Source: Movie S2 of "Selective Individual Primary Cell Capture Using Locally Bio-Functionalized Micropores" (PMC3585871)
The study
The authors coat the inner wall of 15 µm wide, 10 µm deep pores in silicon chips with DNA strands (oligodeoxynucleotides, ODN), to which antibodies against B or T lymphocyte surface proteins can be attached, and test how unlabelled-looking cells of similar size behave at these pores.

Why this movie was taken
It is the control, with a pore carrying ODN only and no antibody. The cells are primary mouse (C57BL/6) splenocytes, a mix of B and T lymphocytes, cultured 24 h with concanavalin A and suspended in PBS. They were loaded from above and sediment onto the chip. Imaging is grey-scale transmitted light on an inverted microscope, a single view along the pore axis; B and T cells cannot be told apart this way. The pore lies in a square membrane about 60 µm wide. The file opens with a title card and schematic. No clock or scale bar is visible in the frames supplied; the frame interval is not stated.

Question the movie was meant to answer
What do cells do when they reach a pore whose wall carries ODN but no antibody?

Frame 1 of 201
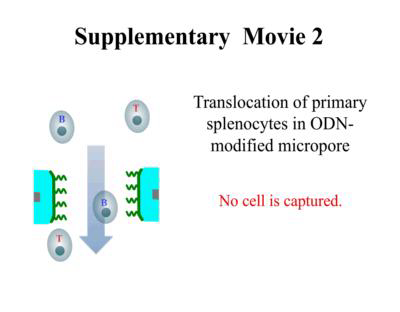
The system is a mixed population of mouse splenic B and T lymphocytes meeting a short pore whose wall carries DNA strands and nothing that recognises a cell. Resting lymphocytes are typically 6-8 µm across, and concanavalin A, which cross-links T-cell surface glycoproteins, can enlarge some into blasts over 24 h. Most should therefore fit a 15 µm pore without squeezing, although they may brush its wall.

Holding a cell there would require adhesive bonds. In the antibody-bearing pores, these would form between antibody and a B- or T-cell surface protein. Here that partner is missing, and both the DNA and the sialic-acid-rich lymphocyte surface are negatively charged, so strong attraction is unlikely. Integrin adhesion is probably also weak if the PBS lacks calcium and magnesium. The control thus asks whether the DNA coating or nonspecific stickiness alone can detain a sedimenting cell.

No living cell is in view yet. The opening card's schematic shows B and T cells above, within and below an ODN-lined pore, with an arrow for downward passage. Its line "No cell is captured" is the authors' conclusion, which the recording has still to support. Because B and T cells look alike in transmitted light, the movie cannot assign either identity to a passing cell.

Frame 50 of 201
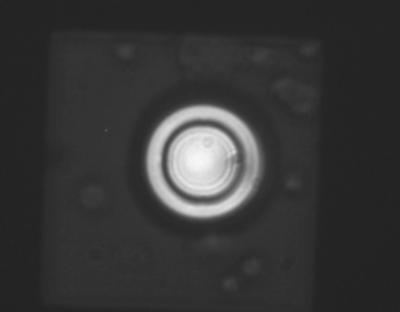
The pore stands open, with no lymphocyte lodged across it, but a body may be near the wall beside the notch, either arriving or leaving. Taking the membrane as 60 µm wide, the bright central opening is close to the stated 15 µm, so a resting lymphocyte would span roughly half of it. On the notch side a soft shading darkens the inside of the opening and the halo beyond, which bulges slightly outward, as an out-of-focus cell bending the light would do.

The faint round body inside the opening is only about 2-3 µm across, too small for an intact lymphocyte; it could be a cell fragment, a platelet or debris. The small notch on the pore wall may be trapped material or a defect in the rim, and it gives a fixed reference: if it persists, it should not be counted as a captured cell.

Blurred bodies, mostly about 3-5 µm, with one lobed body about 11 µm long, lie around the pore and are probably splenocytes, small clumps or debris settled on the membrane. This first live view cannot yet demonstrate free passage.

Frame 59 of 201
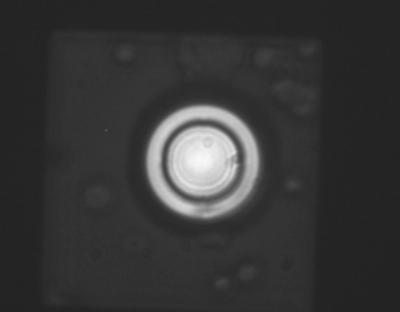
An earlier cell is probably finishing its departure from the ODN-lined pore while a different one reaches the surroundings. The shading beside the notch slides about 45° around the wall and thins to less than half its strength, leaving the opening almost clean, so whatever bent the light there was moving and was not held. A new shadow sharpens on the bright halo well apart from it late in the interval, next to where a faint body had been edging inward. Both shadows are present at once, so these are two bodies.

Some of the splenocytes around the pore are still mobile. Several blurred bodies shift 1-2 µm in different directions while the membrane edge stays put: one beside the pore moves slightly toward it, and the pair farther out moves sideways. I therefore revise my earlier reading that these bodies had settled: at least some are suspended or only loosely resting, probably carried by weak convection as they sediment.

The small body in the opening and the wall notch have not moved, which favours trapped material or a defect.

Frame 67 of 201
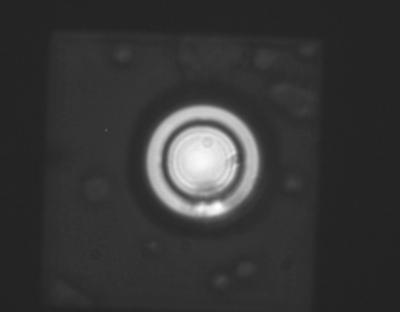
A splenocyte is probably now arriving at the pore mouth and beginning to enter along one side, so the first test of the ODN wall is starting. The shadow noted earlier on the halo turns into a bright patch at the halo's outer edge, which widens to about 7 µm, about one lymphocyte across, and extends inward. Only in the last frames does a darker area appear just inside the opening on the same side. This order fits a cell coming in over the rim, its cytoplasm and nucleus bending the light like a small lens. The patch now has two lobes, which may be one cell's uneven refraction or two cells close together.

The cell is probably carried by sedimentation and weak flow; nothing suggests crawling. Whether it touches the wall cannot be told from a view along the axis, and lingering there would be needed to suggest adhesion. Neighbouring bodies still drift slightly, while the notch and small body stay fixed.

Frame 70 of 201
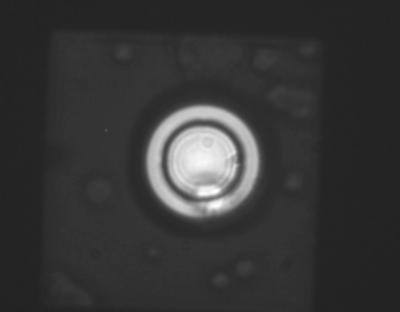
The splenocyte is now coming over the rim into the ODN-lined pore, and nothing has stopped it so far. The dark area just inside the opening deepens and moves about 1-2 µm toward the pore axis; a bright spot then appears behind it and grows steadily to about 5 µm wide. This paired dark and bright edge is what a rounded cell would produce by refracting light, and its steady advance supports the earlier reading of entry.

The patch on the outer halo persists, although one lobe dims as the inner spot grows. It may be the cell's trailing part, the same cell's light redirected by the rim, or a second cell following; counting cells is not yet safe.

The cell is probably sinking and being carried inward, since neighbours still drift slightly. It remains close to the wall, so contact is possible, but continued movement gives no sign of firm adhesion. Complete passage has not yet been shown.

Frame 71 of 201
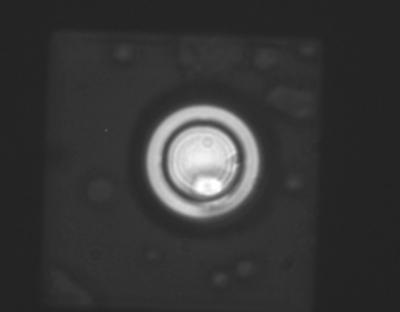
The splenocyte now has most of its visible body inside the ODN-lined pore and is still moving, so the bare DNA wall has not stopped it at the rim. In one frame step the bright band just inside the edge fills out into a rounded body about 6 µm wide and 4 µm across toward the axis. Its centre shifts about 1 µm inward, with the dark crescent still ahead of it. A whole lymphocyte clearing the rim would focus light this way, though part of the brightening may reflect its changing depth as it sinks.

The patch on the outer halo collapses to a faint smear as the inner body grows. This favours one cell seen on both sides of the rim and weakens my earlier suggestion of a second cell following.

The cell fills less than half the pore's width, so it is probably entering without squeezing. It still lies beside the wall, where brief contact is possible; whether it lingers there will test ODN stickiness.

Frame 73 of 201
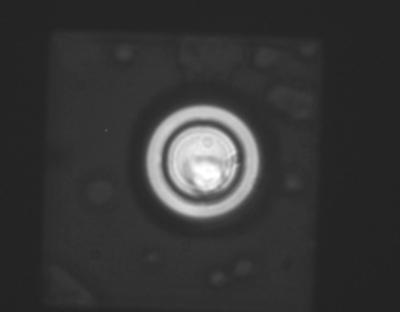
The splenocyte has cleared the rim and now lies wholly within the opening, moving away from the ODN-coated wall toward the pore axis. Its bright centre shifts about 2-3 µm inward over two frame steps, mostly in the first, as the smear on the outer halo disappears. That loss supports one cell crossing the rim, with no second cell following.

The dark crescent becomes a fainter arc extending down both flanks of the bright core, outlining a rounded body roughly 8-9 µm across. This could be a large lymphocyte or a concanavalin A-enlarged blast, although defocus may inflate the outline. The softer edge and new fine fringes probably mean its depth is changing as it sinks.

A cell bonded to the wall should stay against it, so this inward shift argues against firm adhesion. Its trailing side remains near the wall, where brief or weak contact is still possible. Exit from the pore has yet to be seen.

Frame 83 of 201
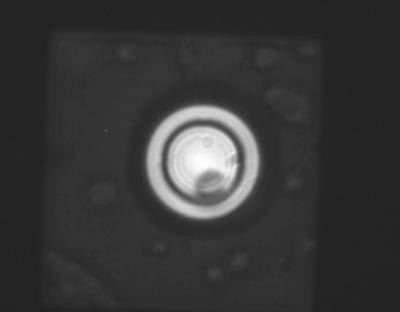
The splenocyte is sinking through the ODN-lined pore and drifting back toward the wall on the side where it entered. Its outline sharpens over the first frames into a closed ring about 7.5 µm across, so my earlier 8-9 µm was inflated by defocus; this is a lymphocyte of ordinary size, with no need to invoke a blast. It stays round and fills only half the pore, so it is not squeezing.

The bright core then gives way to a dark, blurred body, as expected when a cell acting as a small lens passes through the focal plane. It is therefore probably descending toward the lower mouth. Its centre moves about 1-2 µm wallward, so the inward shift I took as evidence against adhesion did not last.

Change slows after the first half. The shadow gradually spreads across the wall's dark edge, which may mean the cell is emerging beneath the rim, but slow sliding along the wall or weak contact is also possible. Exit is not yet shown.

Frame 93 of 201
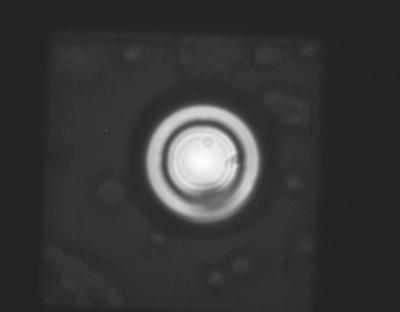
The splenocyte is leaving the open bore of the ODN-coated pore, most likely through its lower mouth, and is beginning to drift sideways beneath the membrane. Its dark body slides steadily outward by about 5 µm, so the shading inside the opening weakens, though part of it still overlaps the bore, while a broader shadow spreads over the wall's edge and onto the surrounding halo. When the cell came in, it brightened that halo; now it darkens it, as expected for a small lens that has crossed to the other side of focus. A return upward is less likely but cannot be excluded in an axial view.

The wall I suspected of holding the cell evidently did not: a bonded cell would have kept its position, so any contact was brief or weak. This agrees with the absence of antibody, though it is a single cell of unknown B or T identity.

Two neighbours shift about 1.6 µm toward the pore and the rest move 1 µm or less, so local convection or weak inflow could account for the motion. The notch and small body remain, confirming that neither belonged to this cell.

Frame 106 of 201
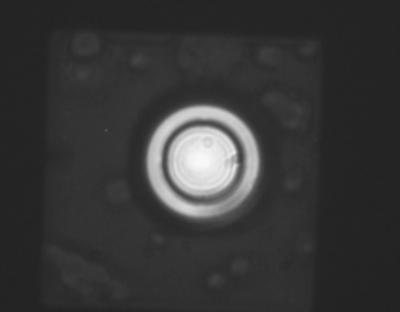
The splenocyte keeps moving away from the pore mouth and leaves the bore of the ODN-coated pore clear, so the DNA wall did not retain it. Its shadow slides off the wall's dark edge, crosses the surrounding halo within about ten frames, and ends as a faint smear just outside it. The wall's edge looks almost restored, with only slight shading left on that side, and no visible cell remains attached there.

Passive drift is the likeliest driver. Several bodies on the opposite side of the membrane shift about 2 µm in broadly the same direction as the cell, while others barely move. That fits weak, uneven convection better than crawling, which would need adhesion. Exit below the membrane remains my inference, because a faint bright smear outside the halo also accompanied entry.

A new rounded body about 6 µm across, probably another lymphocyte, drifts in over the membrane's far edge. Its depth is unknown, so it may not be approaching the pore's upper mouth.

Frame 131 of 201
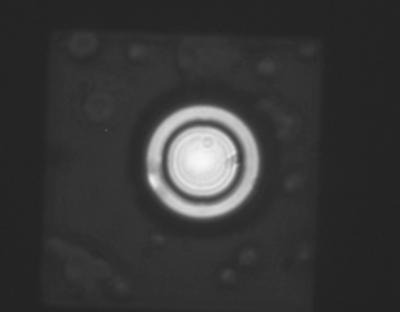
A second splenocyte is probably now arriving at the ODN-lined pore, while the first has gone. The first cell's shading fades from the halo over roughly the first half of the interval and leaves the wall's edge clean, so nothing of it stays attached. Meanwhile, a faint body beside the pore edges about 1 µm toward it and is lost in the dark surround. Later, a weak shadow appears on that side of the halo, and by the last frame a compact bright spot has formed beside it. The first cell's entry also began with a shadow turning into a bright patch, but no body is inside the opening yet, so entry remains a prediction.

Another body slides about 8 µm across the membrane as it expands into a soft ring about 6 µm wide. It is probably a lymphocyte changing depth as it sinks. The pair farther out drifts 2-3 µm, which supports uneven convection delivering cells to the pore.

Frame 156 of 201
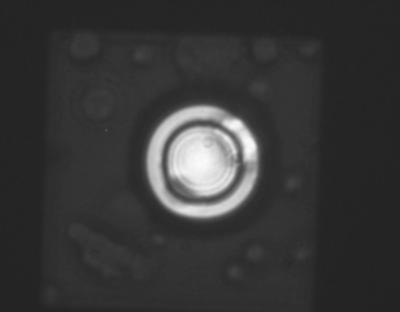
A second splenocyte has entered the ODN-lined pore and is probably leaving through its lower mouth, repeating the first cell's path and confirming the predicted entry. Its bright patch on the halo is joined by a spot inside the rim, then becomes a sharp round body about 6 µm across, undeformed and filling less than half the bore. Within about five frames this gives way to a dark blur at the wall, as expected of a cell sinking through focus. The shadow then slides 2-3 µm along the wall, so any contact is not holding it firmly, though exit is not yet complete.

Meanwhile, the lobed body that has been edging toward the pore since the first live view reaches it from the opposite side. Its elongated outline, by now narrowed at a waist, is lost in the dark surround as a shadow, then a two-lobed bright arc about 10 µm long, forms on the halo, and shading now reaches inside the opening. Its waist favours adjoining cells over one large blast. Entry from opposite sides hints at weak inflow through the pore, as do two other bodies that move about 5 µm toward it, although the farther pair still drifts independently.

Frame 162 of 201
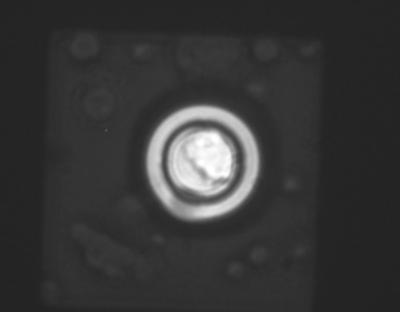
The lobed body has now entered the ODN-lined pore over the rim opposite the second splenocyte's exit, and the DNA wall has not stopped it there. As its two-lobed patch on the halo fades and disappears, a bright band inside the wall widens, and its dark leading edge advances about 4-5 µm, almost to the pore axis. It is roughly 11-12 µm long and 7-8 µm wide, lumpy, and unlike the smooth earlier cells; its length matches the body that approached from outside, so it was already irregular before it met the pore. This favours a small clump, since concanavalin A can bridge lymphocytes through their surface sugars, but one ruffled blast or another splenic cell type remains possible. It still fits the bore without obvious squeezing, though its trailing side lies near the wall, so contact may be broader than before.

Meanwhile, the second splenocyte's shading thins inside the opening and strengthens on the halo beyond the wall, as in the first cell's departure. It is therefore probably moving out beneath the membrane, again without being held.

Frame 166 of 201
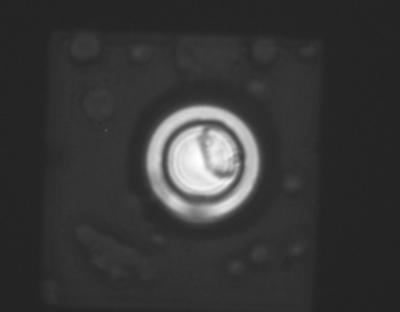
The large body is probably sinking through the ODN-lined pore while drifting back toward the side where it entered. Its inner edge retreats steadily by about 3 µm from the pore axis, and its interior dims as the dark border sharpens. The first cell also moved wallward and darkened before leaving, so this looks like descent through focus, though wall contact over much of its length is now possible and only continued movement will exclude sticking. Its outline has smoothed into an oval roughly 11 by 7-8 µm, which would suit one large blast, but the waisted shape it had outside the pore still leans toward tightly joined cells.

The second splenocyte continues its exit: the wall's inner edge recovers its curve as its shadow slides about 4 µm around the halo, so it is not fixed there. A faint body beside the pore fades as weak shading appears on the nearby halo, the pattern that preceded the second entry, so another cell may be arriving.

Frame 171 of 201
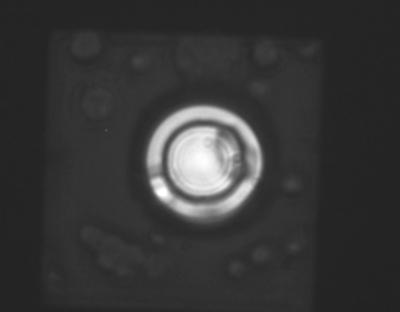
The large body is leaving the ODN-lined pore, so even its long stretch of possible wall contact has not held it firmly. Its inner edge retreats steadily toward the wall by another 3-4 µm as its outline dissolves into a dark blur. Over the last three frames, shading spreads across the wall onto the halo beyond, the same order as in the earlier departures. It is therefore probably emerging beneath the membrane, though part still overlaps the opening. Its transit so far is no slower than the first cell's, consistent with faster sedimentation of a larger body or with flow. Joined cells remain more likely than one blast, but this is not settled.

On the opposite side, the predicted next cell is probably reaching the rim: a bright spot appears beside the weak shading and grows steadily to about 4-5 µm, but nothing has entered there yet. The second splenocyte's shadow shifts outward and thins on the halo, so it too is still departing.

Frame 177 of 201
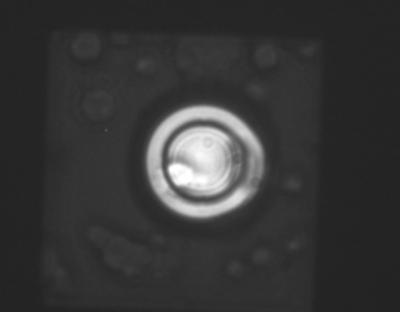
A third lymphocyte-sized cell is now entering the ODN-lined pore from the side opposite the departing large body, confirming the predicted arrival. Its patch on the halo, briefly two-lobed, fades from about the midpoint as a bright spot appears just inside the rim, and within three to four frame steps this becomes a body with a dark leading edge pushing toward the pore axis. The main lobe is about 5-6 µm across, with a smaller lobe alongside, perhaps uneven refraction, an attached fragment or a second body. Entry is again quick, with no pause at the DNA-coated rim.

The large body continues leaving: its shading thins inside the opening while the halo beyond darkens and bulges outward. Some still overlaps the wall, so its release is nearly but not fully shown. The halo where the second splenocyte lingered is clean again, so the wall did not keep it.

Two passages thus overlap in time without blocking the pore. Neighbouring bodies, including the elongated cluster, drift by no more than about 1 µm, some toward the pore, which is compatible with weak inflow.

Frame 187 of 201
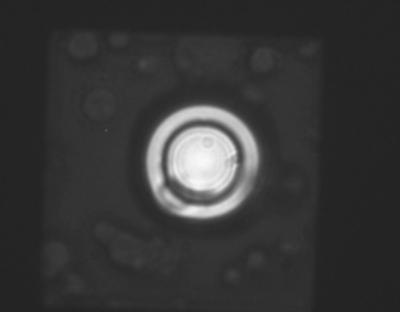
The third cell is sinking quickly through the ODN-lined pore and has almost left its open bore, so its path again shows no firm hold. It advances about 2-3 µm from the rim as a round body about 7 µm across, then sharpens, dims and blurs toward the wall where it entered. From the first frame its smaller lobe is a distinct body about 3-5 µm across, with a notch between the two that widens into a gap. That argues against uneven refraction and favours a fragment or small companion cell.

Both dissolve into shading along the wall, probably as they emerge below the membrane. A mixed bright and dark arc then appears abruptly on the adjacent halo and slides 2-3 µm around it in the direction the second splenocyte's shading took, so it is probably the cell leaving and not another arriving.

The large body's release is now clearer: its shading thins steadily and slides around the halo, the wall and notch reappear, and only slight dimming remains. Any broad contact with bare ODN was therefore reversible. Neighbouring bodies drift in mixed directions, so inflow alone does not explain their motion.

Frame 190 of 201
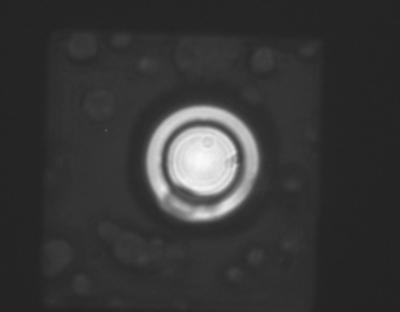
The third cell is moving out of the ODN-lined pore's open bore, and the bare DNA wall shows no sign of holding it firmly. Its shading withdraws steadily from the opening: the lowest stretch of the wall's inner edge regains its curve first, leaving a flattened segment about 5 µm long to one side. That remnant may be the last of the cell or its small companion, which can no longer be told apart.

Over the same frames the material moves sideways as well as outward: the shading on the halo slides about 4 µm around the pore as the neighbouring bright streak dims, and the halo darkens and bulges slightly outward, as it did when the large body left. Nothing advances into the opening, which supports the reading that the arc is the cell emerging beneath the membrane.

The large body's last dimming on the halo also fades, leaving no visible trace of attachment. Neighbouring bodies drift by less than 1 µm.

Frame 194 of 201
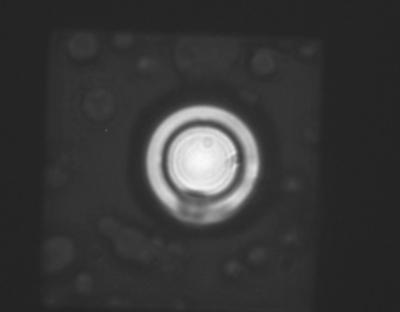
The third cell and its companion keep sliding around the ODN-lined pore's wall, probably near or below the lower mouth. The flattened segment moves steadily about 3 µm along the wall and now covers the lowest stretch, which had just regained its curve. The shading on the halo travels the same way and broadens into a two-part patch about 10 µm across, which may be the cell and its companion drifting out together.

A cell held at a fixed point would not shift like this, so firm adhesion remains unlikely. The second splenocyte also slid this way before leaving. Weak flow is the likeliest cause, but rolling on brief, weak contacts is possible, and full release is not yet shown.

A small bright patch appears on the halo near the notch in the last two frames. It might be another cell arriving, but nothing has entered there.

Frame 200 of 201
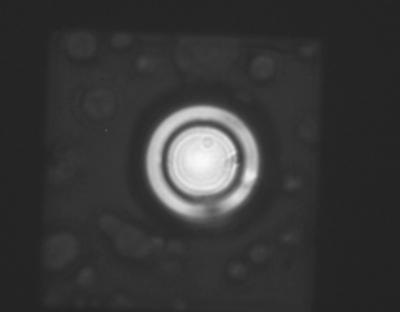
The third cell and its companion have now left the open bore of the ODN-lined pore, so the bare DNA wall did not hold them. The flattened segment shrinks steadily and the wall's inner edge regains its full curve, while the shading on the halo slides a further 3-4 µm around the pore and narrows to about half its width. Its course ties the departures together: cells came in at different sides of the rim, yet each one's shading slid toward the same part of the halo, between the notch and the first cell's entry side. One shared current or tilt beneath the membrane explains that better than adhesion, though brief weak contacts remain possible. Some trace remains, so the last material is probably still drifting away.

The bright patch near the notch sharpens and shifts 1-2 µm along the halo, perhaps a cell arriving, though no body was seen approaching there. A weak dimming also appears on the halo nearer the large body's entry side, next to a body that has been moving toward the pore, the way earlier arrivals began. Nothing has entered at either place.

Every body seen entering has thus cleared the bore, which supports the authors' "No cell is captured". The support is limited to a few cells of unknown B or T identity, with downward exit inferred from an axial view.

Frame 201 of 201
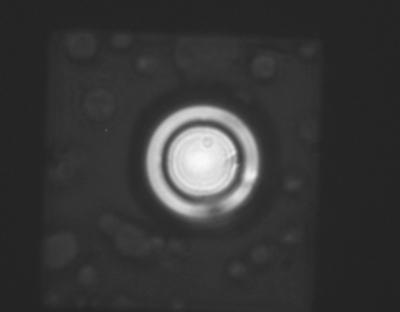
The ODN-lined pore ends the recording open, with no lymphocyte in its bore. Little changes in this single step: the last shading from the third cell and its companion shifts by no more than about 0.5 µm around the halo, too little to confirm continued drift. Its final release beneath the membrane is therefore likely from the earlier sliding, but not seen to finish.

The bright patch near the notch and the weak dimming nearer the large body's entry side stay put, with nothing inside the adjacent rim. Either may be another cell about to enter, and their fate is unknown.

The small body and the notch have persisted throughout, so neither is a captured cell. The movie thus shows that bare DNA did not firmly retain the few bodies that entered, probably because the wall offers no ligand for their surface proteins. It cannot exclude brief, weak contacts or show what antibody would add, which needs the antibody-bearing pores for comparison.

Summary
Mouse splenic lymphocytes sediment from above into a pore wide enough for them to pass unsqueezed. Holding one would take adhesive bonds, but the wall carries only DNA, with no antibody to bind their surface proteins. Gravity and probably weak, uneven flow carry the cells: most mobile bodies around the pore end 2-13 µm closer to it, while others never move. Times are frame numbers, since the interval is unknown.

At frame 50 an earlier cell was probably just leaving, its shading gone from the bore by about 60. A first tracked cell reached the rim at about 60-67, lay inside the bore by 73 and cleared it by about 104. A second arrived near 131, was inside by 140-143 and had left the open bore by about 160. A larger lobed body, 11-12 µm long and visible outside the pore from the start, entered by 157-162 and cleared the bore by about 186. A third cell with a small companion entered by 177, overlapping the large body's departure, and left the bore by 200. Each stayed near the wall yet kept moving. At frame 201 the bore was empty, with residual shading and two possible new arrivals on the surrounding halo.

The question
Cells reaching the ODN-only pore enter without obvious delay, pass through its bore and leave it; none was captured. Entry and clearance are shown at frames 60-106 (first cell), 131-166 (second), 149-187 (large body) and 168-200 (third cell and companion). Each occupied the bore for roughly 15-40 frames. In the authors' anti-CD90 movie, by contrast, two bodies stayed in the bore until it ended, about 125 and 190 frames, while others passed; the comparison assumes similar frame intervals.

The movie answers the question partly. It clearly shows no lasting retention in the bore, but downward exit is inferred from focus changes in an axial view, and the third cell's last shading remains at 201. Only four entries were seen, B and T identities are unknown, and brief contacts cannot be excluded. It cannot show by itself why cells pass.

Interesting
1. Cells enter on different sides but leave toward one. Arrivals come in roughly straight toward the axis, whereas the shading of every departing cell slides around the pore toward the same part of the halo (frames 50-60, 94-118, 149-170, 168-189, 183-200). The convergence is fairly certain; a common current or chip tilt below the membrane is the likeliest cause, with rolling on weak contacts less likely. Inert beads, a levelled or deliberately tilted chip, and side-view tracking would separate these.

2. The large body (149-186) was lobed and waisted before it reached the pore (118-140), which favours joined cells over one activated blast. Concanavalin A could bridge them; activated mouse T cells can also clump through the integrin LFA-1 and its ligand ICAM-1 (PMC6143661). Its size is moderately certain, its identity unknown. Nuclear and membrane dyes would count cells; methyl-α-mannoside, which competes for concanavalin A, should disperse lectin-bridged pairs, and an LFA-1-blocking antibody integrin-bound ones.

3. The third cell travelled with a 3-5 µm companion, distinct from it by frame 178. It may be an apoptotic fragment, a platelet or a small cell. Two bodies are likely, a biological link is speculative. Annexin V, CD41 and DNA staining could identify it.

